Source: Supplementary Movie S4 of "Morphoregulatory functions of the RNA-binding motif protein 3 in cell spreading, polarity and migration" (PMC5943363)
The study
The authors raise or lower the level of RBM3, a cold-inducible RNA-binding protein, in cultured cells and examine cell shape and movement.

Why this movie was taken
It is one of a set of live recordings of B104 neuroblastoma cells in three conditions: control (EGFP alone), RBM3 knockdown (EGFP plus an siRNA against RBM3) and RBM3 overexpression (EYFP-RBM3). The file's own caption gives only its number, but the text assigns Movies S3-S5 to the knockdown condition. Green is therefore EGFP, which marks transfected cells and does not show where RBM3 is; untransfected cells are not visible. 48 h after transfection the cells were lifted with trypsin, replated onto glass coverslips coated with 5 µg/ml fibronectin, and filmed on a confocal microscope at 35-37 °C and 5% CO2. Single panel. Images were acquired every 5 min; the time of the first frame after replating is not stated, and no clock or scale bar is visible in the two frames seen.

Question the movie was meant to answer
What shapes do cells with reduced RBM3 take over time after replating, and do they move, and how?

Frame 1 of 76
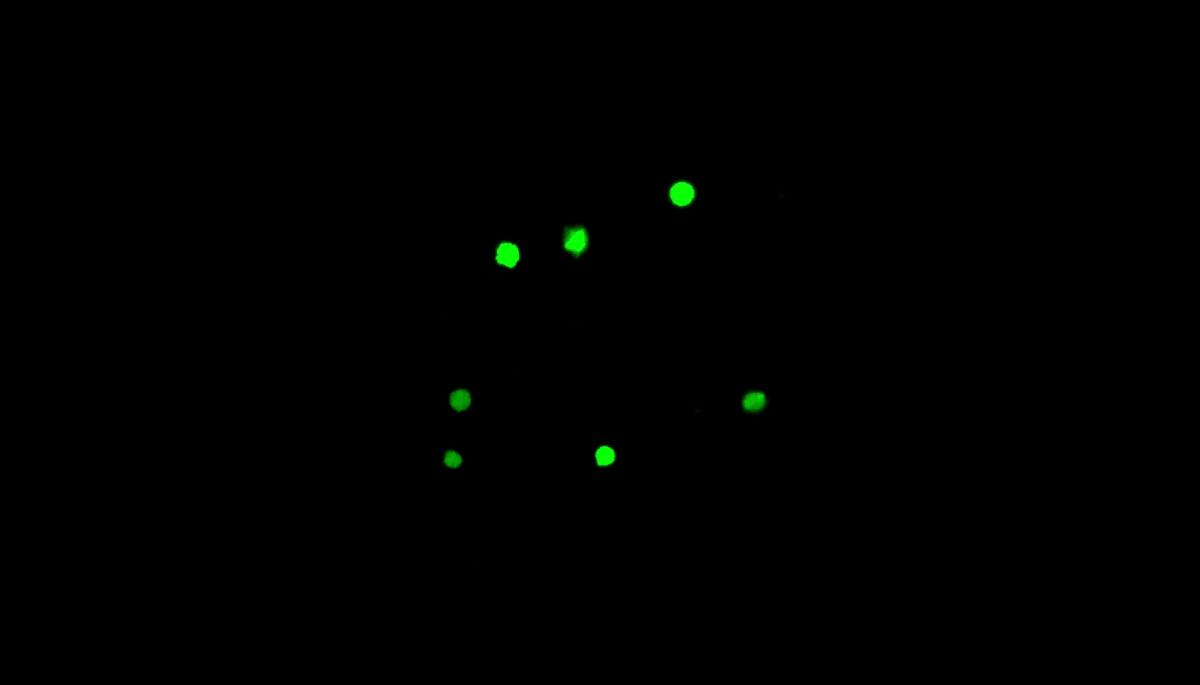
These B104 neuroblastoma cells are in the earliest phase of rebuilding their attachment to a surface. Trypsin stripped their adhesions and they rounded up under cortical actomyosin tension. To spread again, integrins must bind the fibronectin on the glass and assemble adhesions, while Rac- and Cdc42-driven actin polymerisation pushes out lamellipodia and filopodia. Rho-driven myosin contraction opposes that spreading. Whether a cell then stays symmetrical or breaks symmetry into a front and rear decides whether it can migrate. RBM3 binds RNA and is known from other work to affect translation, so lowering it probably reaches this machinery indirectly; the movie asks which shapes and movements result.

At this moment seven EGFP-expressing cells lie well apart, nearly all compact and round, with no long processes and no obvious front or rear. The first signs of engagement are probably in the upper pair: one cell has a dimmer, angular skirt around its bright body, as expected of a thin margin starting to spread, though out-of-focus light could contribute, and its neighbour has a slightly scalloped edge, from small protrusions or blebs. Cytoplasmic EGFP differs between cells, probably through plasmid uptake and cell thickness, so brightness does not measure how far RBM3 has fallen in each.

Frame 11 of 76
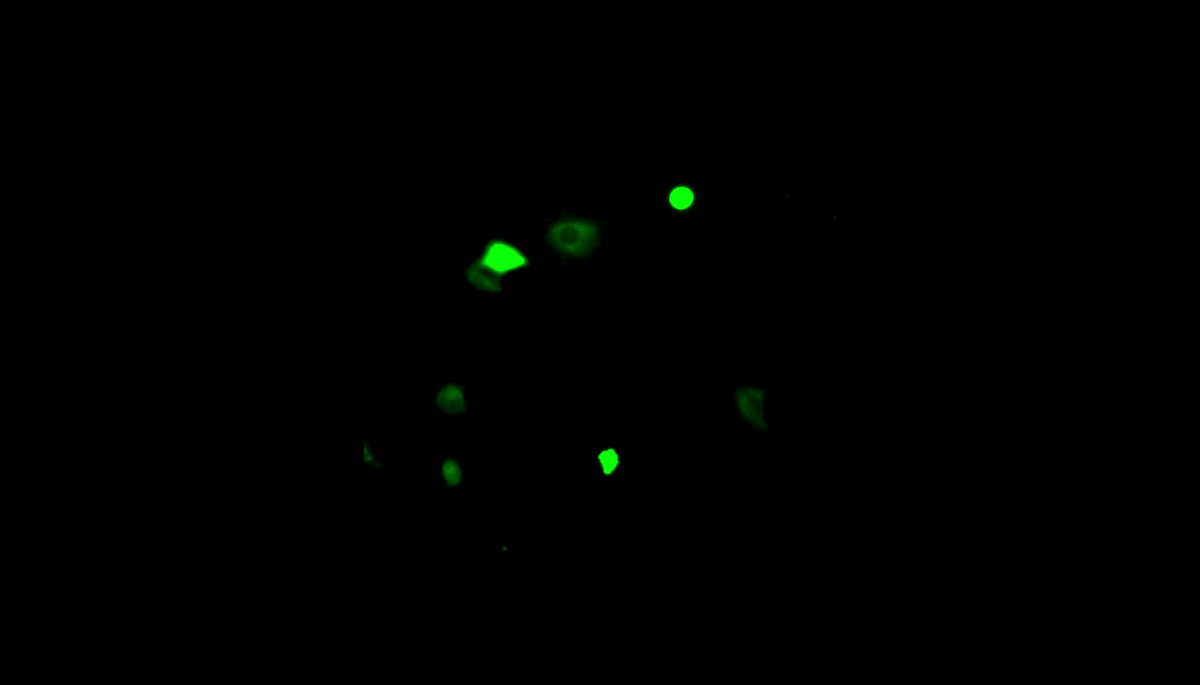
The cells are switching from rounded suspension shape to adhesion, but each at its own pace, and some are already breaking symmetry. Two cells flattened together, within about 10 minutes. The cell with the dim skirt roughly doubled its area, supporting the earlier reading of a spreading margin; it now has a broad outline around a dark disc, probably the nucleus, and its EGFP dims as cytoplasm thins, though focus may contribute. The right-hand cell spread almost as fast and fairly evenly, to about 1.7 times its area, before becoming a lopsided wedge.

The skirted cell's neighbour became angular, as if pulled between adhesion points, then widened a narrow protrusion into a thin one-sided sheet in the last 10 minutes. That suggests a lamellipodium driven by local Rac-dependent actin assembly, although an overlapping cell is not fully excluded.

Elsewhere contraction still competes with adhesion: the bright lower cell repeatedly pushes out and withdraws rounded lobes, probably blebs, and the lower-left cell extended a tail, then shortened it. The uppermost cell remains round. No cell has clearly migrated yet.

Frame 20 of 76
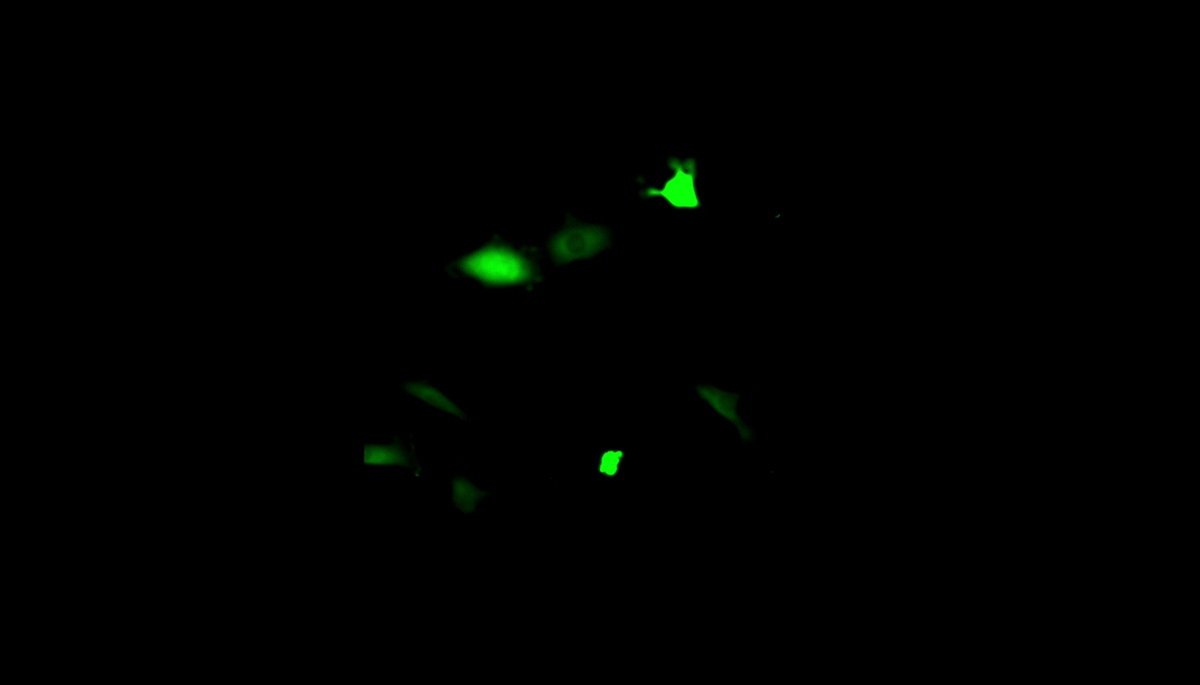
Most cells have now broken symmetry, and some are beginning to move. The right-hand cell narrowed into a spindle within about 10 minutes, then shifted by roughly its own width, its broader end advancing while a thin tail trailed. This fits actin-driven protrusion at the front with myosin pulling a rear still held by adhesions. The left-hand round cell first fanned out on one side, then drew into a spindle, its inner end staying nearly fixed, so this is partly stretching. The lower-left cell swaps protrusions as its body shifts, and another cell is entering at the edge.

The uppermost cell has engaged, becoming angular and then sending out several arms with widened tips, probably small competing lamellipodia. Beside the flattened cell, the bright body spread into its dim sheet and became lens-shaped, which favours one cell over an overlap. The flattened cell only grew and shortened a spike.

The bright lower cell keeps blebbing without spreading. One small bright cell in the set's presumed control movie also stays unspread and lobed, so this behaviour need not come from low RBM3.

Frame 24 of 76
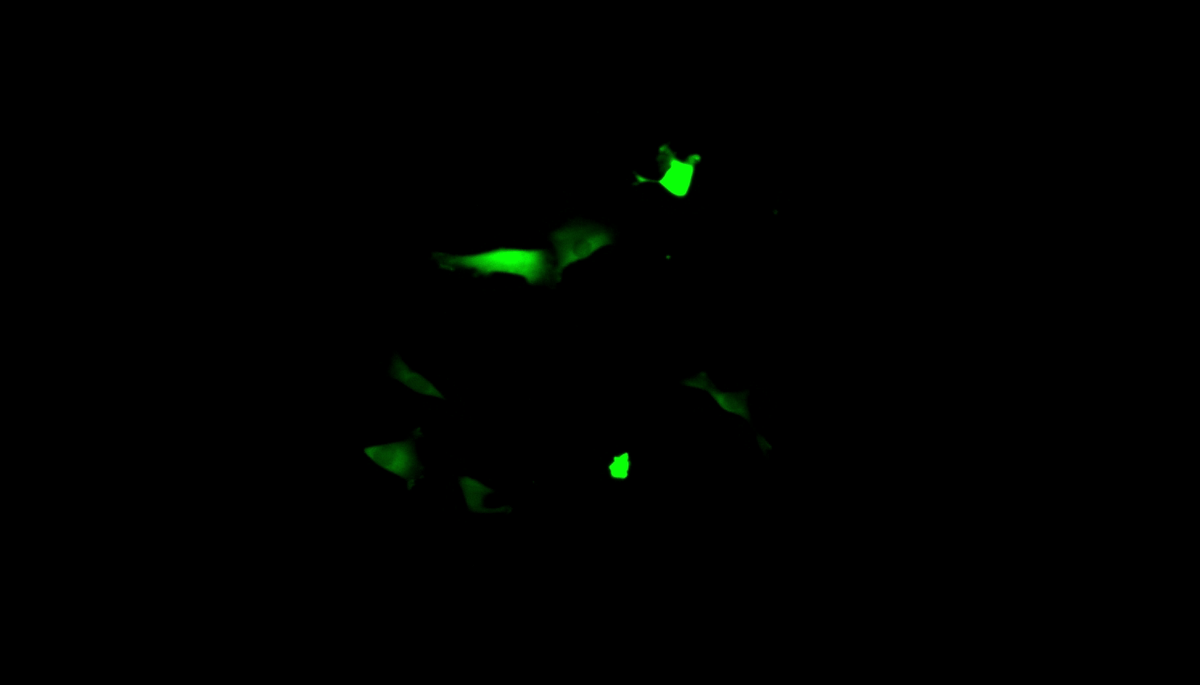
The left spindle cell now completes a real migration step. Its front kept extending for about 15 minutes while its inner end lagged, then that end pulled in within the last 5 minutes and left the cell shorter, displaced and wider in front. Rear adhesions probably gave way under myosin tension. The cell entering at the edge also advances, broad ruffled front first and tapered rear behind.

The flattened cell and its lens-shaped neighbour have met: their margins first touched about 15 minutes ago and are now pressed together. The flattened cell drew its lower edge into a concave arc, probably contractile actin strung between adhesions, while spreading a thin sheet on its upper side, and the neighbour stretched into a long taper pointing away from the contact. Whether the contact itself prompts this is a guess.

The right-hand cell pushed out a new widened tip, yet its tail tip also reached outward, joined by a barely visible thread. Its body hardly moved, so my front-and-tail reading was too simple: its two ends are competing.

The uppermost cell's side arm thinned to a fork-tipped process as its lower edge retracted. The bright lower cell still blebs without spreading.

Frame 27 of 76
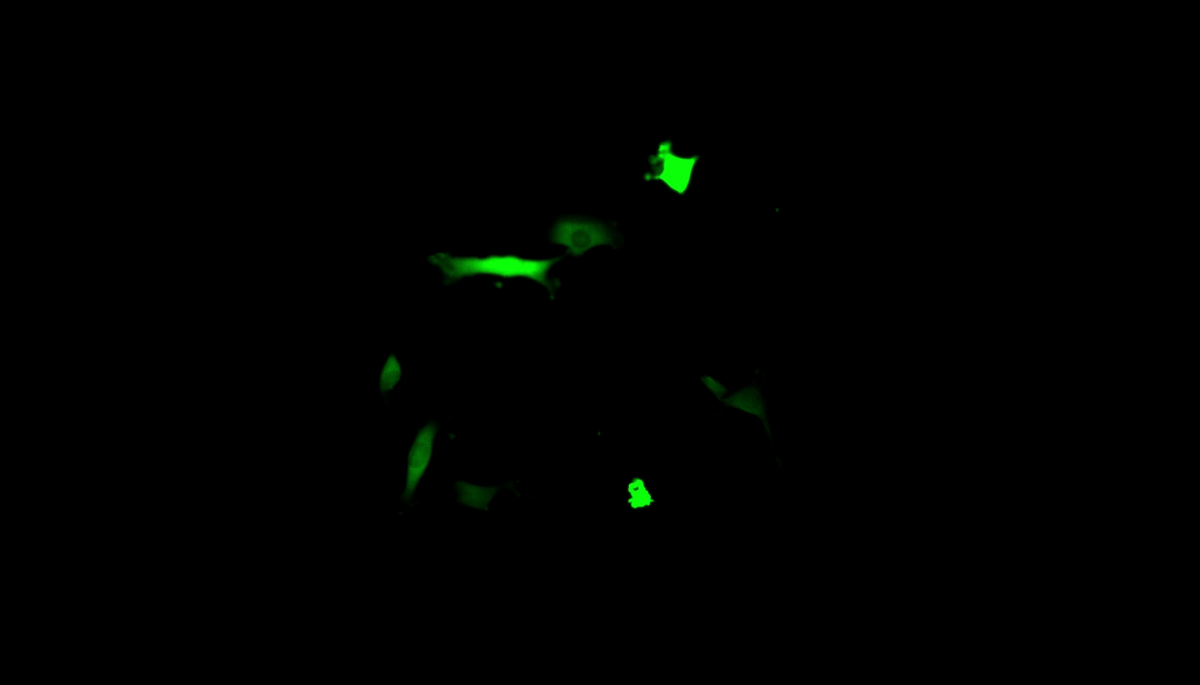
Retraction dominates this interval, and it turns cells as well as moving them. The cell that entered at the edge held its triangular form for about 5 minutes, then its tapered rear came in and its body moved forward. The two corners of its former front became the ends of a spindle lying across its path, so lateral adhesions probably held while the middle of the front collapsed. The left spindle cell pulled in its inner end, swung round and shrank to a compact lens; its brighter EGFP fits thicker cytoplasm.

The right-hand cell's body spread into a triangle away from its widened tip, which shortened to a lobe on a thin neck, while its opposite tail thinned to a thread. The flattened cell withdrew its lower corner from the contact with its neighbour. The neighbour's near end became two arms around a concave edge, and one arm still bridges to the flattened cell, so the broad contact has shrunk to a narrow tether that is probably under tension.

The bright lower cell, still unspread, shifted more than a body width in two jumps, with lobes changing each frame. Bleb-driven crawling or passive drift of a loosely held cell could explain this.

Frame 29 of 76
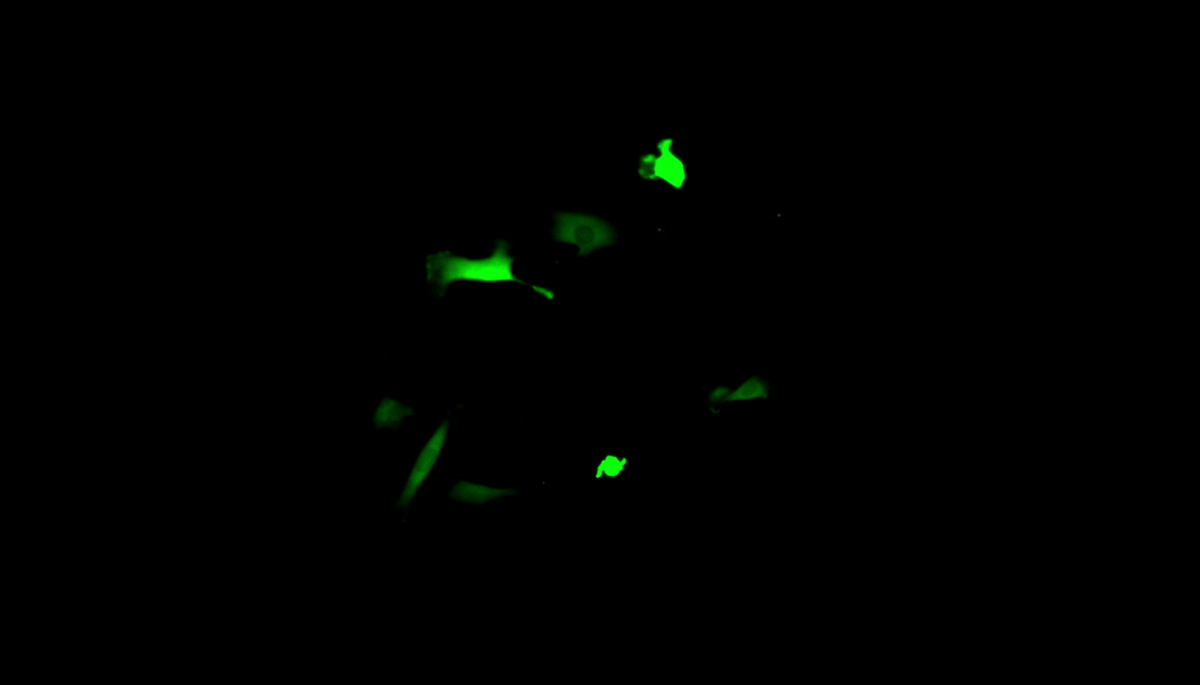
Asymmetry is turning into movement in the bright elongated cell. Within about 5 minutes it lost the arm that had bridged to the flattened cell, ending a contact held for about half an hour. Its rear then pulled inward while the tip of the other arm stayed put, leaving a thin tail ending in a club. This suggests a rear adhesion still holding against myosin pull. The opposite end broadened into a dim, ragged sheet, probably a lamellipodium, as the body shifted away from the flattened cell. Loss of the protrusion at a contact is the first step of contact inhibition of locomotion in other cells (PMC2927909), so repulsion is plausible here, though ordinary rear retraction would look similar; a new upper protrusion shows polarity is incomplete.

The right-hand cell's tail shortened to a beaded stub, then vanished, yet its body barely moved: losing one end is not migration. The compact left-hand cell jumped more than its own width in 5 minutes, then paused, spread wider. The uppermost cell withdrew its far corner while its side arms merged into a sheet.

The bright lower cell also jumped, then stayed in place while its two arms were rearranged, so loose attachment remains likely.

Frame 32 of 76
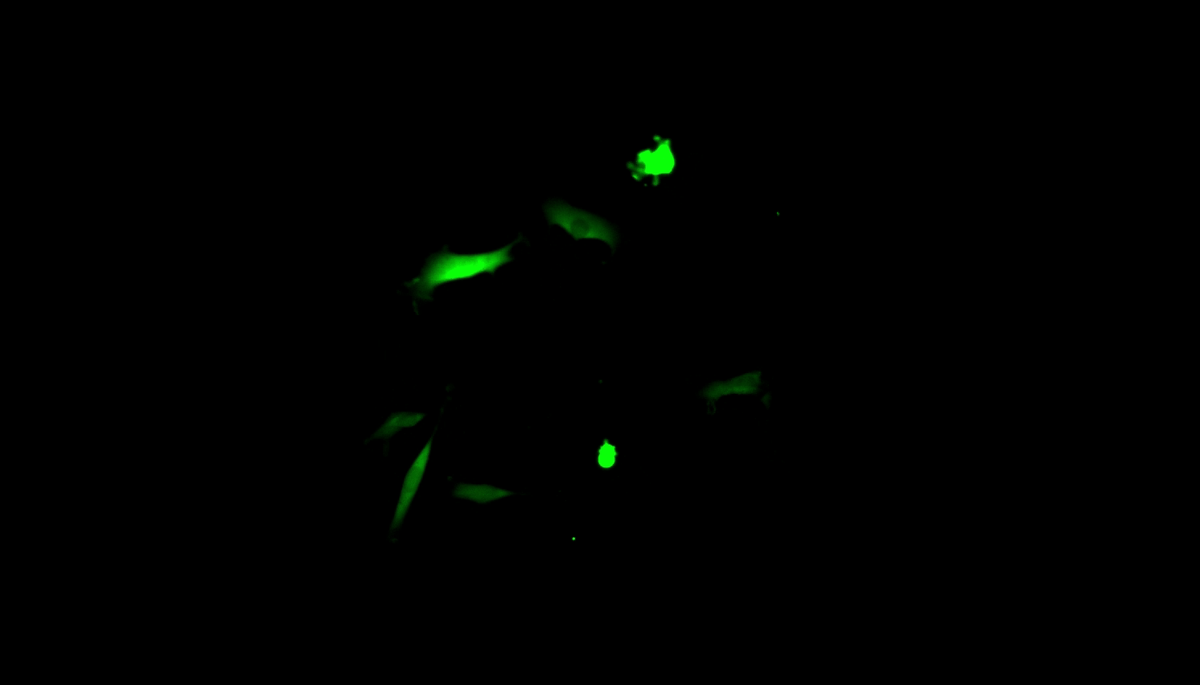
The spindle cells are mostly renegotiating which end is the rear. In the bright elongated cell, the clubbed tail vanished within 5 minutes, so that adhesion probably yielded to myosin tension. The upper protrusion then became the new trailing end, thinning into a hooked arm before shortening. The opposite sheet turned downward and ended in thin, ragged extensions as the body shifted slightly.

The long lower-left spindle slid along its own axis, its far end thinning to a thread still joined to a faint tip that crept the other way. That cell body can move, but its ends pull apart. The compact left-hand cell stretched into a spindle again, mainly in the last 5 minutes. The right-hand cell's thin neck filled with cytoplasm, merging lobe and body.

The flattened cell became a crescent, its nucleus near the concave edge and its margin advancing opposite, suggesting slow polarised movement. The uppermost cell's side sheet broke into knobby lobes as its far corner retracted. The bright lower cell now carries its lobes on one side and shifted that way, which modestly favours bleb-driven movement over drift.

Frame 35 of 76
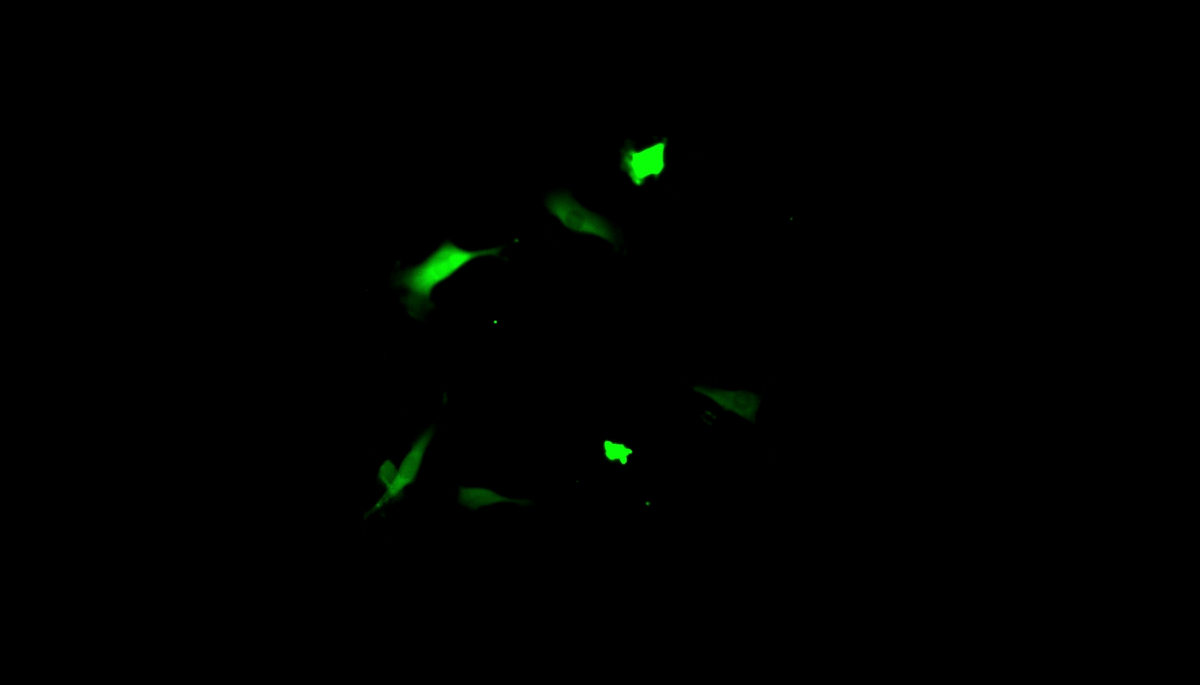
Polarity is becoming more stable in some cells, and two neighbours have now met. The left-hand spindle pulled both ends in within 5 minutes, then reached toward the long lower-left spindle and moved its compact body until the two overlap. Both myosin-driven collapse and new protrusion thus moved it. The long spindle lost its visible thread and slid partway back toward the faint tip, which hardly moved, so the link may persist below detection. Its opposite end looks longer, but that process could belong to the neighbour.

The bright elongated cell kept its direction: its sheet widened and its body advanced as the arm behind thinned, favouring one front over competing ends. The right-hand cell became a wedge, broad around the nucleus. Its side protrusion had looped around a small dark, round spot, and as it withdrew it left that loop behind as a ring of labelled cytoplasm. This suggests it had wrapped a small unlabelled object and let go. The flattened cell's nucleus and concave edge moved toward its advancing margin, supporting slow migration.

The uppermost cell replaced its knobs with a ragged sheet and shifted that way. The bright lower cell moved sideways, not toward its previous lobes, weakening my case for bleb-driven movement.

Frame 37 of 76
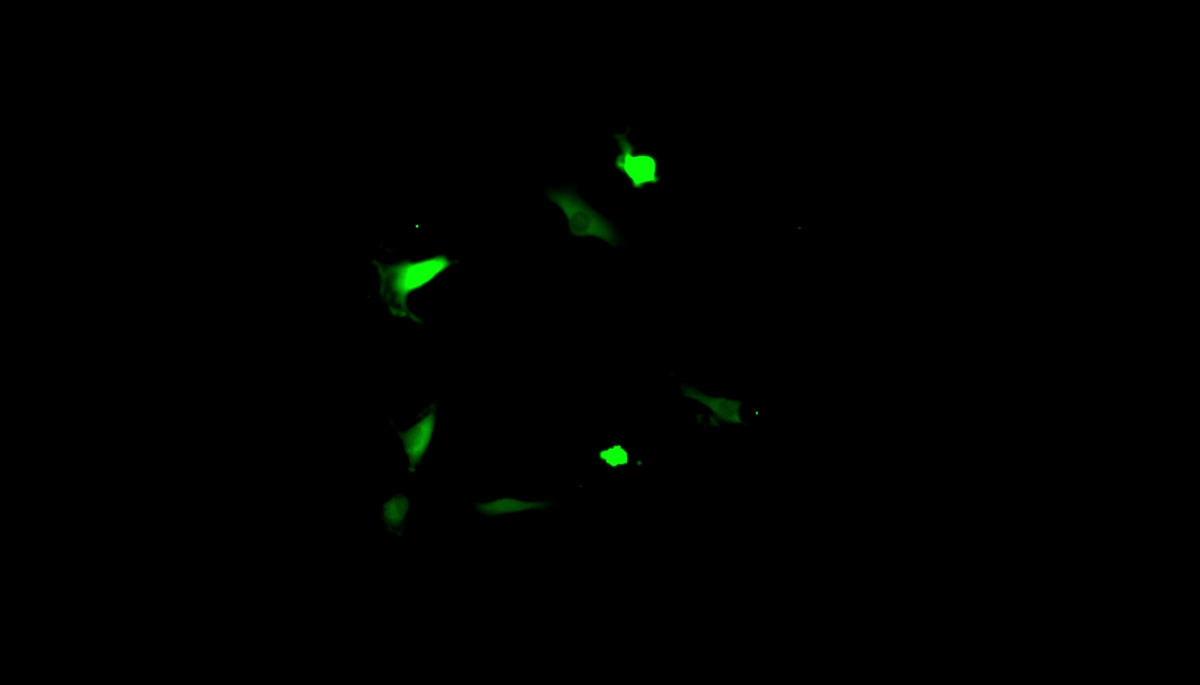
The two touching cells have separated, mainly within the first 5 minutes. The long spindle collapsed into a compact body near its upper end, and a visible thread now joined it to the faint tip, confirming that link. The other body lies about a cell length away, where the lower process had been, so that process was probably its own. Contact inhibition of locomotion would explain this, but so would myosin-driven retraction that happened to coincide with contact; the cells' identities are inferred.

The bright elongated cell kept its polarity: its rear tail retracted in the last 5 minutes, its body thickened, and its front splayed into thin strands. The lowest spindle pulled in its broad rear first, then lengthened its tapered front, while the right-hand cell's body followed its narrow process, so a wide end need not lead.

The flattened cell's nucleus now bulges from its formerly concave edge, weakening my migration reading. The uppermost cell rounded behind one narrow arm. The bright lower cell still blebs, unspread.

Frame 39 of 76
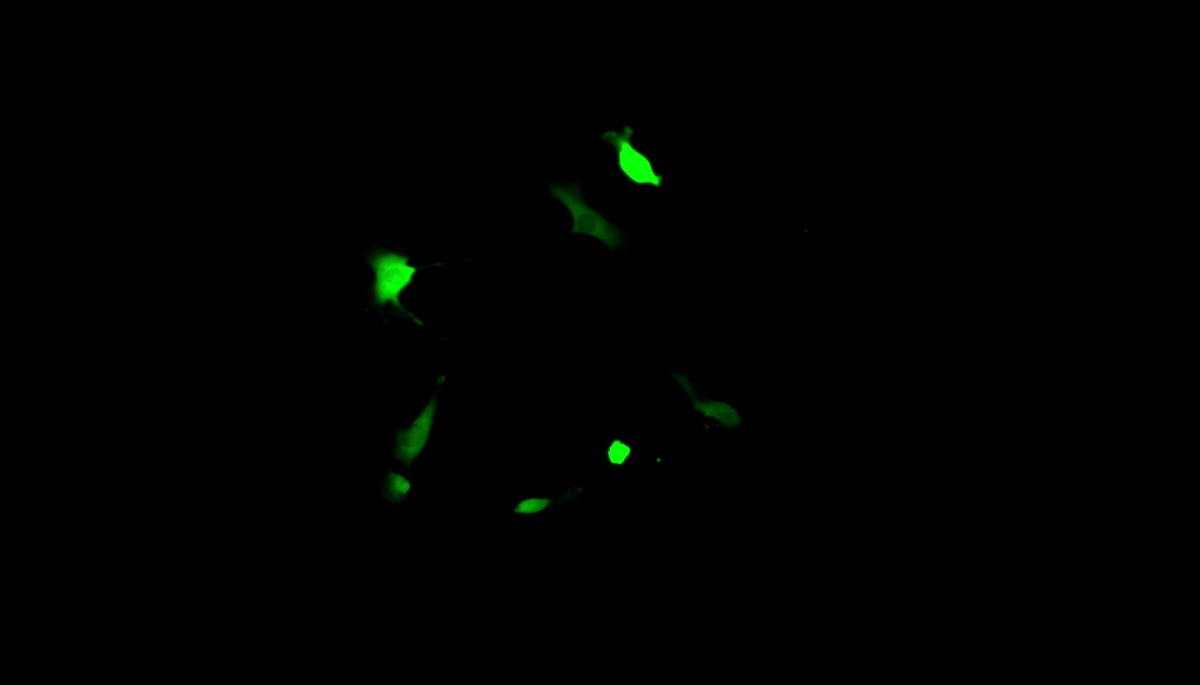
Several cells now show migration as two separate steps, protrusion first and contraction after. The lowest spindle sent out a faint, widening tip, then pulled in its rear within the last 5 minutes, becoming a brighter, compact lens displaced toward that tip. The bright elongated cell's body moved onto its former sheet, drawing its rear into a clubbed tail and then a beaded thread; its lower arm stayed anchored. Myosin tension probably drives both, with rear adhesions yielding at different rates.

The smaller lower-left cell extended a point toward its former contact partner, then jumped about a body length until they nearly met. This weakens contact inhibition as the reason they parted. The partner stretched both ways, and cytoplasm now swells its distant tip.

The uppermost cell became a spindle between a forked arm and a new opposite tail. The right-hand cell's process lengthened while its body stayed where its last step had put it. A side strand from that body has reached the dark round spot it had left ringed with cytoplasm and is curving around it again, as expected if the cell is gripping a small unlabelled object. The bright lower cell withdrew most lobes yet stayed round.

